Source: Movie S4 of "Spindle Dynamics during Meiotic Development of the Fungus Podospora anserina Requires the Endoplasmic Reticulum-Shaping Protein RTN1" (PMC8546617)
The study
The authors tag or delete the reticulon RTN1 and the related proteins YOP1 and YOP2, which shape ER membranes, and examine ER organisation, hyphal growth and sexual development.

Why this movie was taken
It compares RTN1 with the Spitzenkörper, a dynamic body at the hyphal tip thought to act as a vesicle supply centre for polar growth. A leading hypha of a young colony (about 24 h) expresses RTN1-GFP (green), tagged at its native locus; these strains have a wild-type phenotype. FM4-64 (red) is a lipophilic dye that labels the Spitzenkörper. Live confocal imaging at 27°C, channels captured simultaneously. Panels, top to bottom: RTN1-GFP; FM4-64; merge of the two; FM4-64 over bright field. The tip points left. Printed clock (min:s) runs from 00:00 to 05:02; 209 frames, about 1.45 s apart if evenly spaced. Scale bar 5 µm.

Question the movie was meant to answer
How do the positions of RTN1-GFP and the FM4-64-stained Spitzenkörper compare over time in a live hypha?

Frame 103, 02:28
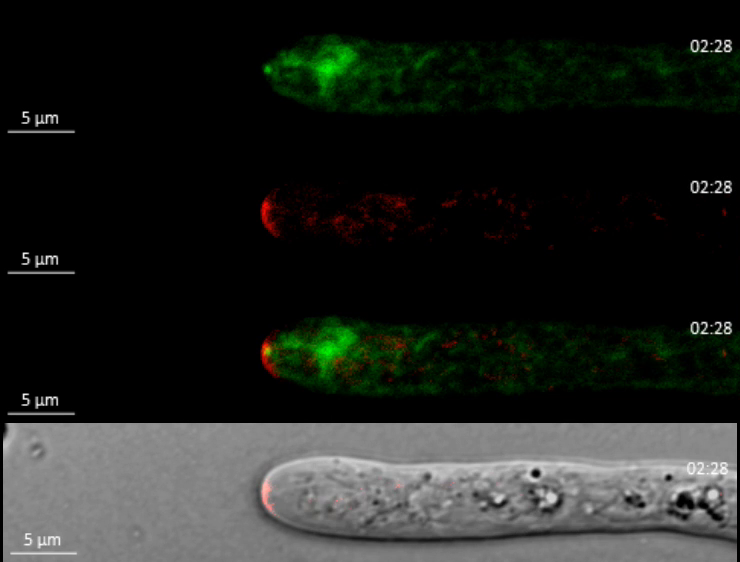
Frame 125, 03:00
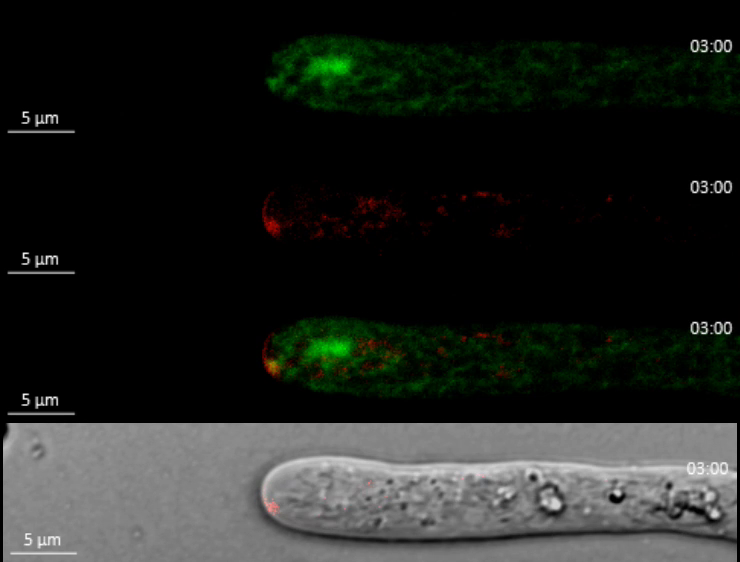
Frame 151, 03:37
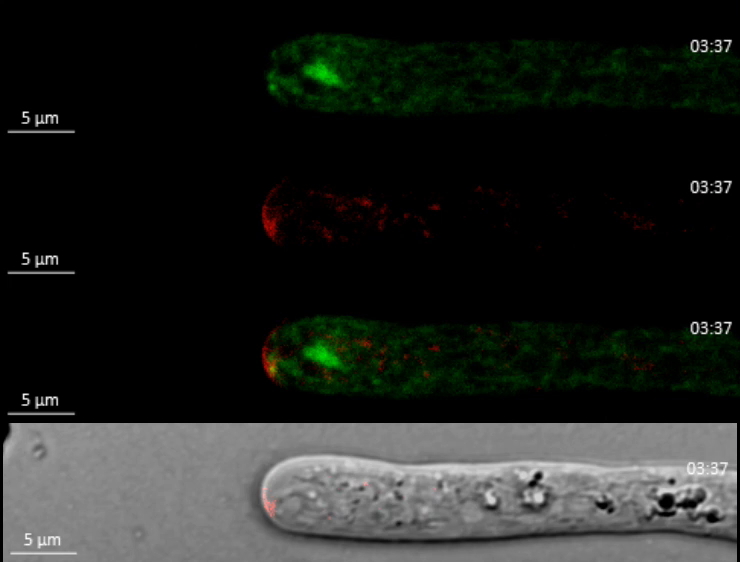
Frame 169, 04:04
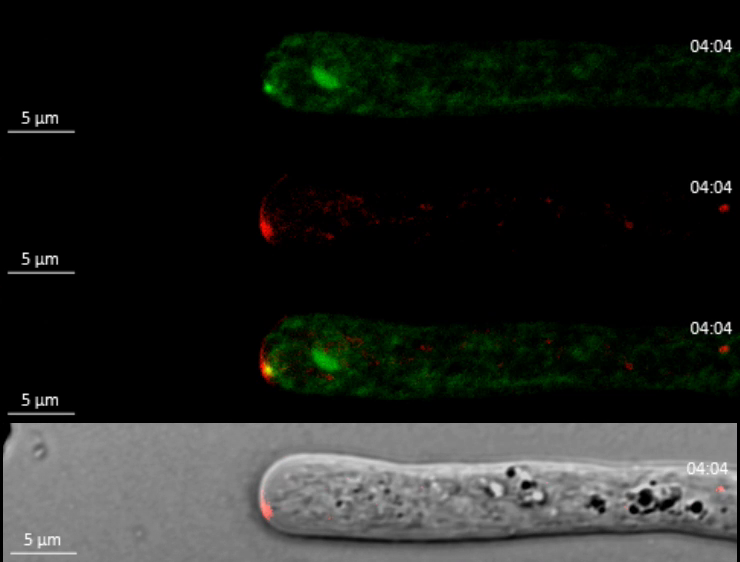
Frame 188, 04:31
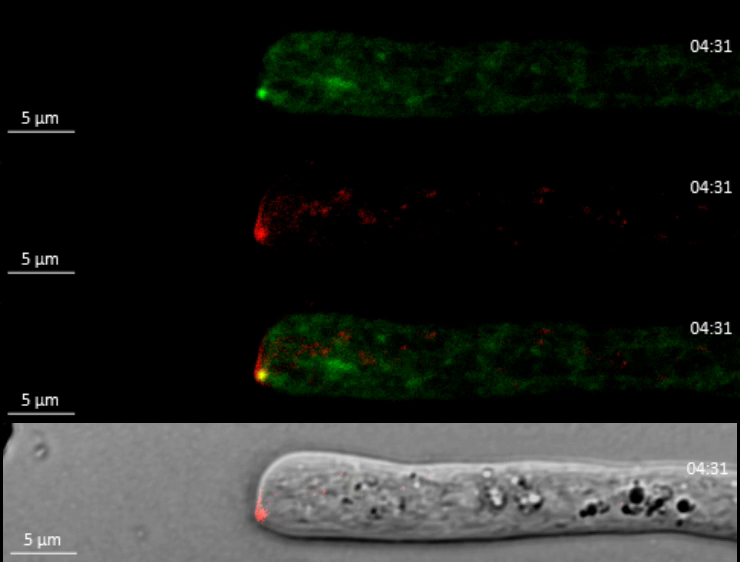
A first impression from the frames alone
Apical RTN1 moves with the Spitzenkörper through an off-axis shift, loss of focus and reassembly, without needing tip advance. Seen: with the tip stalled, FM4-64 and RTN1 both shift about 1 µm to the same flank (02:46–03:00), weaken, become compact again there by about 03:50–04:04, and advance together into the beak. Inference: RTN1 is recruited or tethered to the apical complex itself, rather than pooled at the geometric tip or pushed forward by growth. This is a stronger test than co-localisation at a growing tip. Binding and membrane identity remain unresolved.

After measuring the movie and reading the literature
RTN1 follows the tip body through a turn
In one fungal thread that paused and turned, the membrane-shaping protein RTN1 and the dye-stained growth-directing body at its tip slid about 1.5 µm to the same side, faded and came back there; the authors already report this, and only small differences in timing between the two are left unreported.

What cannot be tested comes first. There is one hypha, one turn and one optical plane, with no single-label control and no perturbation. Whether RTN1 is tethered to the tip body is therefore open.

A fungal hypha grows where its Spitzenkörper, a cluster of secretory vesicles, sits. The first reader noticed that when this hypha paused, the ER protein RTN1 at its tip moved sideways with the dye-stained Spitzenkörper, faded and reformed with it before a new outgrowth.

The pixels bear this out in 1 of 1 two-colour event. While the front stood still (net -0.1 µm over frames 104-150), both separately tracked signals left the old axis and settled 1.3-1.7 µm to the same flank. Their lateral tracks correlated at 0.96, with a mean gap of 0.30 µm. Both dimmed to less than half and recovered at the new site by about frame 161. Dye leak is excluded in the direction that matters most: the brightest RTN1 mass shows no red, and stained membrane shows no green. Steady shank signal and sharpness argue against bleaching or a global focus jump.

The match is not exact. The dye crossed to the flank about four frames before RTN1. Its recovery midpoint came 5-9 frames (7-13 s) earlier. But RTN1 returned in two steps, the first together with the dye, so a clean delay is not shown. Loss from the old apex was simultaneous. During the outgrowth, short-term movements were only weakly coupled (0.29), and the dye faded while RTN1 stayed bright. Local tilt of the small RTN1 core out of plane could explain part of this. Reassembly also overlapped with bulging of the flank, slow from about frame 115 and faster from about 150, so 'without tip advance' applies to the shift only.

Of three other movies opened, one supports the idea in a single colour: in S5 the GFP-RTN1 spot stays at the leading edge of a turning tip. S3 has no stall and S2 loses the tip.

That RTN1 follows the Spitzenkörper rather than pooling at the geometric tip is well supported here. Recruitment is inferred, since two structures drawn to one polarity site would look alike.

The authors already say this about this very movie: position changes, disappearance and reappearance were mirrored by RTN1. Figures 4 and S3 show it statically. A later paper describes RTN1 membrane flowing from the Spitzenkörper, and its loss and reformation around arrest is known in Neurospora. The finding is real but reported; only the imperfect timing is left, and it is weak.

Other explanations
1. Crosstalk (under 2%): RTN1 mass gives red 0-1; dye-stained membrane gives no green.
2. Global focus change, bleaching or drift (about 5%): shank signal and sharpness steady, old apex dims while flank brightens. Local z movement of the small core is untested, and is a serious rival (about 40%) for the timing differences.
3. RTN1 pooled passively at the geometric tip or pushed by growth (about 5%): it left the apex during the stall.
4. Both drawn independently to one polarity site or actin focus without association (about 25%, a mechanism overlapping with the best explanation): not separable here.
5. Ordered assembly, dye cloud first and most RTN1 later (about 20%): midpoints and the shift fit; RTN1's first step, simultaneous with the dye, goes against it; 1 event, and FM4-64 also includes plasma membrane.

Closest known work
Nearest: PMC8546617 (source, opened): same movie, same conclusion; left over as new are only the measured tracks and the imperfect timing. PMC12427119 (opened; same organism and reporter): RTN1 membrane flow and strands between Spitzenkörper and apical ER, strands seen without YOP1; no stall or assembly order in the passages read. PMC6613077 (opened): Neurospora Spitzenkörper shrinks, disappears and reforms on collision or branching; no RTN1 in the passages read. PMC8304394 (opened): Arp1 tip signal lost in arrested hyphae, reappears on new axis; different protein. PMC3265482 (opened): polarisome proteins disperse and are recruited again around cell fusion. PMC8092280 (opened): Spitzenkörper in confined tips. PMC7275032 (abstract only): Spitzenkörper scaffold assembly cascades.

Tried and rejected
Crosstalk, global bleaching, defocus, clipping and splicing as causes after about frame 100: rejected. Lag in loss of signal: none. Constant lag: rejected; best intensity shift is 0 frames over 95-130, 1 over 95-150, 3 over 110-165, 6 for the rise alone; the 12 over 150-205 is at the search limit and not used. A clean one-step delay of RTN1: not supported, because of the two-step recovery. My first draft said nine regions; it was one window with nine smoothing/statistic choices, plus one edge-following band. S5 tracking failed through memory and wrong masking, then redone. Missing tests that cannot be run: second two-colour event, z-stack, single-label control, perturbation.

